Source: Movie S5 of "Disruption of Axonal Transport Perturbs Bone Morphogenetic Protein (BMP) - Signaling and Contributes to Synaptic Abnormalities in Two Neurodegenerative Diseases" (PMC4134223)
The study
The authors use Drosophila larvae to ask how transport along motor neuron axons relates to BMP signalling and to synapse shape, using motor protein mutants and larvae expressing human disease proteins.

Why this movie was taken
It is one of a set filming the BMP receptor Thick veins tagged with GFP (TKV-GFP) in axons of segmental nerves of dissected third-instar larvae. Here the larva also expresses polyQ77, a pathogenic expanded glutamine repeat protein, through the pan-neuronal APPL-GAL4 driver. Other movies show TKV-GFP alone, with reduced motor proteins, or with another disease protein. Single greyscale panel; bright signal is TKV-GFP. Widefield, 100x oil objective, 150 frames. The caption gives 2 s per frame, but the printed clock runs from 00:00.000 to 02:29.187, about 1 s per frame; this mismatch is unresolved. Stated resolution 0.126 µm per pixel, if the file was not resized; no scale bar. In the matching figure, cell bodies lie to the left and synapses to the right; this is not marked in the movie.

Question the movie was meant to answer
How does TKV-GFP behave along axons when polyQ77 is expressed: does it move, in which direction, and how is it distributed?

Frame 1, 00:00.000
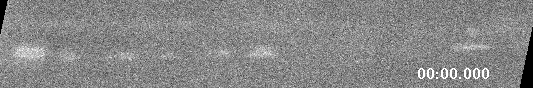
Motor neurons in the larval segmental nerve send long axons from the ventral nerve cord to the body-wall muscles, and the BMP receptor Thick veins (TKV) has to travel along them. From other work, kinesin carries newly made receptor on vesicles toward the synapse, along microtubules whose plus ends point that way. There the muscle ligand Gbb activates TKV together with the type II receptor Wit, and dynein can carry internalised receptor back toward the cell body, where BMP signalling promotes synapse growth through phosphorylated Mad. These neurons also express polyQ77, and expanded polyglutamine proteins can aggregate and disturb axonal transport: larval nerves expressing huntingtin with 128 glutamines collect axonal accumulations of a synaptic vesicle protein (PMC7331280). The movie therefore tests whether TKV-GFP cargo still moves.

At the start, TKV-GFP is unevenly distributed: several weak patches lie in a row along what is probably one axon or a tight bundle, with dim stretches between them. The largest, enlarged here, spans roughly 4–5 µm if the stated scale holds, too long for a single transport vesicle. It is probably a cluster of receptor-carrying membranes, perhaps a local jam, although defocus could broaden it. Farther along the nerve, a thinner streak may belong to a neighbouring axon, and a small compact spot lies just beside it. One frame cannot separate stalled from moving cargo, and polyQ77 itself is not labelled.

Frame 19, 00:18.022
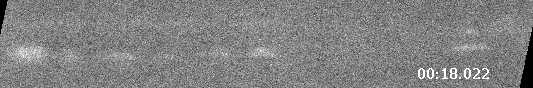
The TKV-GFP accumulations stay put: over 18 s on the printed clock (about 36 s if the caption's interval is right), each patch along the axon keeps its place and spacing, and the thin streak farther along the nerve does too. Their brightness and edges only flicker. In other larval axons, kinesin- or dynein-driven vesicles often run at around 0.5–1 µm/s, so cargo moving steadily would have shifted by many micrometres. These clusters are therefore not being carried as units in either direction, which strengthens the reading of stalled membrane, though receptor held in the axonal plasma membrane or in stationary endosomes would look the same.

No receptor-carrying vesicle can be followed across the dim stretches, but the noise could hide small, faint ones. Vesicles could also enter and leave a patch in balance without changing it. Whether polyQ77 causes the stalling cannot be judged from this movie alone.

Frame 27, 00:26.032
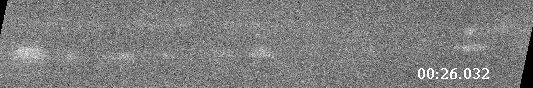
TKV-GFP stays parked in the axons. Over these 8 s on the printed clock, each receptor cluster holds its place, from the largest to the faintest ones between it and the next bright patch, and none splits, merges or sheds a piece that can be followed. Cargo running at the 0.5–1 µm/s known from other larval axons would have covered about 4–8 µm, roughly the length of the largest cluster, so even a short run of a whole patch should show.

A small compact spot lies just beside the thin streak, probably in a neighbouring axon. It looks sharper at the end, but it dims and returns from frame to frame without moving, so this is not evidence of receptor arriving. If it does belong to another axon, stationary TKV is not confined to one axon. A brief pause becomes less likely the longer the clusters stay, but stalled vesicles and receptor in stationary membrane still look alike.

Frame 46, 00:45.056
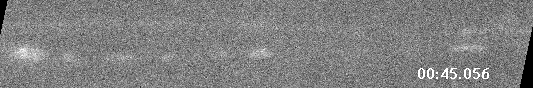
TKV-GFP cargo remains parked. Over another 19 s on the printed clock, every cluster along the main axon keeps its place and spacing, and so does the thin streak, while a steady motor-driven run would have covered some 10–19 µm. The largest cluster's brightest part varies slightly, but no piece leaves it toward either the cell body or the synapse.

This persistence also says something about how the receptor is held. Receptor diffusing freely in the axonal plasma membrane, at rates typical of membrane proteins (around 0.1 µm²/s), should spread by a few micrometres in 45 s and blur the smaller clusters, yet they stay distinct. TKV is therefore probably confined, either inside stalled vesicles and endosomes or tethered in place; the movie cannot say which.

The compact spot beside the streak remains distinct throughout and creeps only about 0.2–0.3 µm toward the row of clusters, measured against the stationary streak. A compact object that stays this well defined is probably a single vesicle or endosome, and for now it is paused or nearly so.

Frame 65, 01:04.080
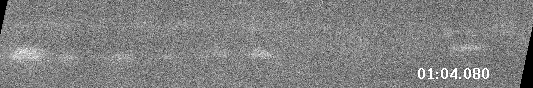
TKV-GFP cargo now moves beside the streak. The compact spot, paused until now, leaves its site at about 00:52 and travels roughly 2 µm toward the row of clusters by about 01:00, averaging some 0.2–0.3 µm/s and reaching perhaps 0.5 µm/s in the middle of the run. It then slows almost to a stop. Its signal can be followed through the whole run while the streak stays still, so this is one object moving within its axon, not tissue drift or two separate faint spots. It dims and broadens as it goes, probably because it leaves focus or spreads along the axon. If the movie is oriented like the figure, the run is toward the cell body, the direction dynein drives, although no motor is labelled here. Motor-driven transport of receptor is therefore not abolished in this nerve, but this cargo makes only a short run between pauses.

TKV-GFP in the main axon remains held in place: all six clusters and the thin streak keep their positions, and none sheds a trackable piece. The fainter clusters flicker from frame to frame, and no cluster clearly grows, so this movie gives no sign of a jam actively collecting more receptor than it loses. Slow arrival or balanced exchange could still be hidden.

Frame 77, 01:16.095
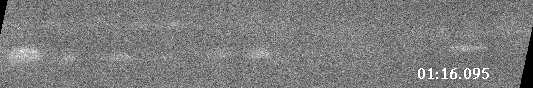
TKV-GFP stays held in the main axon for another 12 s on the printed clock. All six clusters keep their order and spacing, and the thin streak stays in place. Steady motor-driven cargo would have covered roughly 6–12 µm, so the clusters still look confined, whether in stalled vesicles, endosomes or tethered membrane.

The carrier beside the streak has slowed after its run. It stays near its new site, some 2–3 µm from where it started, and creeps another 0.5–0.8 µm toward the row of clusters, dimmer and broader than before. A run followed by slow movement is expected of a vesicle whose motors detach, meet an obstacle or pull against opposing motors; the movie cannot say which.

A faint, broken line running parallel to the clusters is probably another axon with little TKV-GFP. Its clearest patch, nearly level with the fourth cluster, stays where it is, so this axon too holds some receptor in place.

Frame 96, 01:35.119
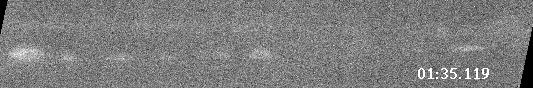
TKV-GFP remains held in place in the main axon. Over another 19 s on the printed clock, all six receptor clusters and the thin streak keep their order and spacing, and none splits, spreads or releases a piece that can be followed. The weakest clusters fade and return at the same sites, so this is flicker, not receptor leaving and being replaced.

The carrier beside the streak is paused: it wanders by only a few tenths of a micrometre around the site it reached earlier, roughly 3 µm nearer the row than where it began. Its pause has now lasted longer than its run, which fits cargo that moves in short bursts.

In the faint parallel axon, weak, broad patches persist nearly level with the fourth cluster and near the last one. No continuous path leads away from them, so small passing vesicles remain possible but are not demonstrated.

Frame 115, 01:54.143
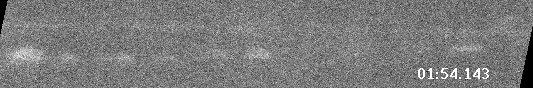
TKV-GFP moves again beside the streak, this time the other way. The paused carrier shifts about 0.5 µm back from the row of clusters, and between about 01:42 and 01:47 a weak piece of signal runs on from it by roughly 2 µm, at about 0.4 µm/s, then pauses level with the streak. The rest of the signal stays behind, so two faint spots now lie where there was one. Either a receptor-bearing membrane has split, or two vesicles that overlapped have separated; the resolution cannot decide. If the movie is oriented like the figure, this run is toward the synapse, the direction of kinesin, so cargo in this axon can still move both ways.

The main axon does not share this movement. All six clusters and the streak keep their order and spacing for another 19 s, and no piece can be followed away from any of them. They have now stayed put for nearly two minutes, or almost four at the caption's interval. Axonal vesicles in other studies often pause for only seconds, so this looks like long-term retention rather than an ordinary pause, whether in stalled vesicles, endosomes or tethered membrane.

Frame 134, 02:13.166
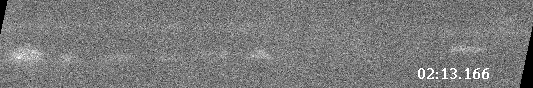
TKV-GFP cargo beside the streak keeps moving in short bursts. The piece that separated earlier rests level with the streak until about 02:00, then moves some 1.5 µm farther from the row of clusters in about 6 s, roughly 0.25 µm/s, and pauses again. The carrier left behind stays near its site at first and then follows in the same direction by less than 1 µm. Both shifts are toward the synapse if the movie is oriented like the figure. Alternating runs and pauses are what a motor-driven vesicle does, so these membranes are still attached to working transport, though they make little progress.

TKV-GFP remains held along the main axon for another 19 s on the printed clock. All six receptor clusters and the thin streak keep their places, and no piece can be followed leaving toward either the cell body or the synapse. The third cluster keeps its long, uneven shape with the brighter end in the same place, so several receptor-bearing membranes may lie close together there without exchanging position.

Weak patches persist in the faint parallel axon too, so some receptor is probably retained there.

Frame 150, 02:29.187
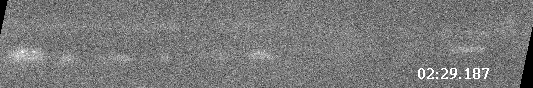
TKV-GFP cargo beside the streak reverses as the movie ends. The carrier that had been following toward the synapse side turns at about 02:17, and by about 02:26 has moved roughly 0.7 µm back toward the row of clusters, brighter and more compact than in the previous interval, so it has probably come back into focus. The second, weaker spot drifts the other way by another 0.5–0.8 µm. Changes of direction are expected when a vesicle carries both kinesin and dynein.

TKV-GFP is still held in place along the main axon. Over these last 16 s on the printed clock, the receptor clusters and the thin streak keep their sites, and no piece can be followed away from them. The fifth cluster looks weak in the last frames, but its signal over several frames is unchanged, so this is flicker and not a departure.

Across the whole movie, then, most TKV in this stretch is retained in discrete, immobile accumulations, while a little receptor beside the streak still moves both ways in short, interrupted runs. That fits stalled cargo in the clusters, but stationary endosomes or tethered membrane remain possible, and small, faint vesicles could escape detection. Attributing the retention to polyQ77 requires comparison with TKV-GFP alone.

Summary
Motor neurons carry the BMP receptor TKV along their axons. From other work, kinesin moves it toward the synapse, where muscle-derived Gbb activates it, and retrograde transport of receptor-carrying endosomes lets phosphorylated Mad build up in the nuclei (PMC5802963). In this polyQ77-expressing larva, TKV sits in discrete accumulations along what is probably one axon or tight bundle. Six clusters, the largest 4–5 µm long, and a streak farther along the nerve persist from 00:00 to 02:29 by the clock. They shift by only about 0.3 µm, all together, as slight tissue drift would produce. Cargo at 0.5–1 µm/s would have covered about 75–150 µm. Weak clusters flicker from frame to frame, but averaged over many frames every cluster keeps roughly its signal.

A compact spot beside the streak is the exception. It is paused until about 00:50, runs roughly 2 µm toward the clusters by about 01:00, creeps on by less than 1 µm and pauses. At about 01:42–01:47 a weak piece separates from it and runs roughly 2 µm the other way; after about 02:00 that piece moves another 1.5 µm. The remaining spot follows by less than 1 µm, then turns back near 02:17.

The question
The movie answers in large part. Most visible TKV-GFP does not travel, and its distribution is uneven, with accumulations separated by dim stretches. Some does move: the receptor beside the streak makes short runs of 1.5–2 µm at about 0.2–0.5 µm/s, broken by pauses, in both directions. The first run is toward the cell body and the later ones toward the synapse, provided the movie is oriented like the figure; all speeds halve at the caption's interval. Along the row of clusters, no vesicle even a third as bright as that spot makes a steady run of about 15 s, though fainter or shorter runs could be missed. In the companion movie of TKV-GFP alone, the nerve is more evenly labelled and several vesicles run in both directions, though some bright spots stay nearly still there too. That contrast fits obstruction with polyQ77, but it is one nerve against one. Stalled cargo cannot be told from stationary endosomes or tethered receptor.

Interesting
First, the six clusters lie about 5–7 µm apart, followed by a dim stretch of roughly 22 µm before the streak. TKV may be held at preferred axonal sites, such as microtubule gaps or polyQ aggregates. Confidence is low: six clusters are few, the axon may leave focus, and the streak may lie in another axon. Co-imaging labelled polyQ, microtubules and an axon marker, across many axons, would test this.

Second, the clusters neither spread nor clearly grow over two and a half minutes, so their receptor is probably confined, with little net accumulation. Confidence is moderate for confinement and low for turnover, because balanced exchange would look the same. Photobleaching one cluster would reveal exchange; endosome markers or electron microscopy would identify the membrane.

Third, one carrier ran, paused, apparently gave off a piece and reversed while the clusters nearby stayed still. Working motors therefore seem to remain in at least one axon, and retention may depend on the axon or the cargo. Confidence is high that it moved and moderate that it split, because two overlapping vesicles could have separated. Sparse labelling, brighter and faster imaging and kymographs would test it, with dynein or kinesin reduction asking which runs each motor drives.

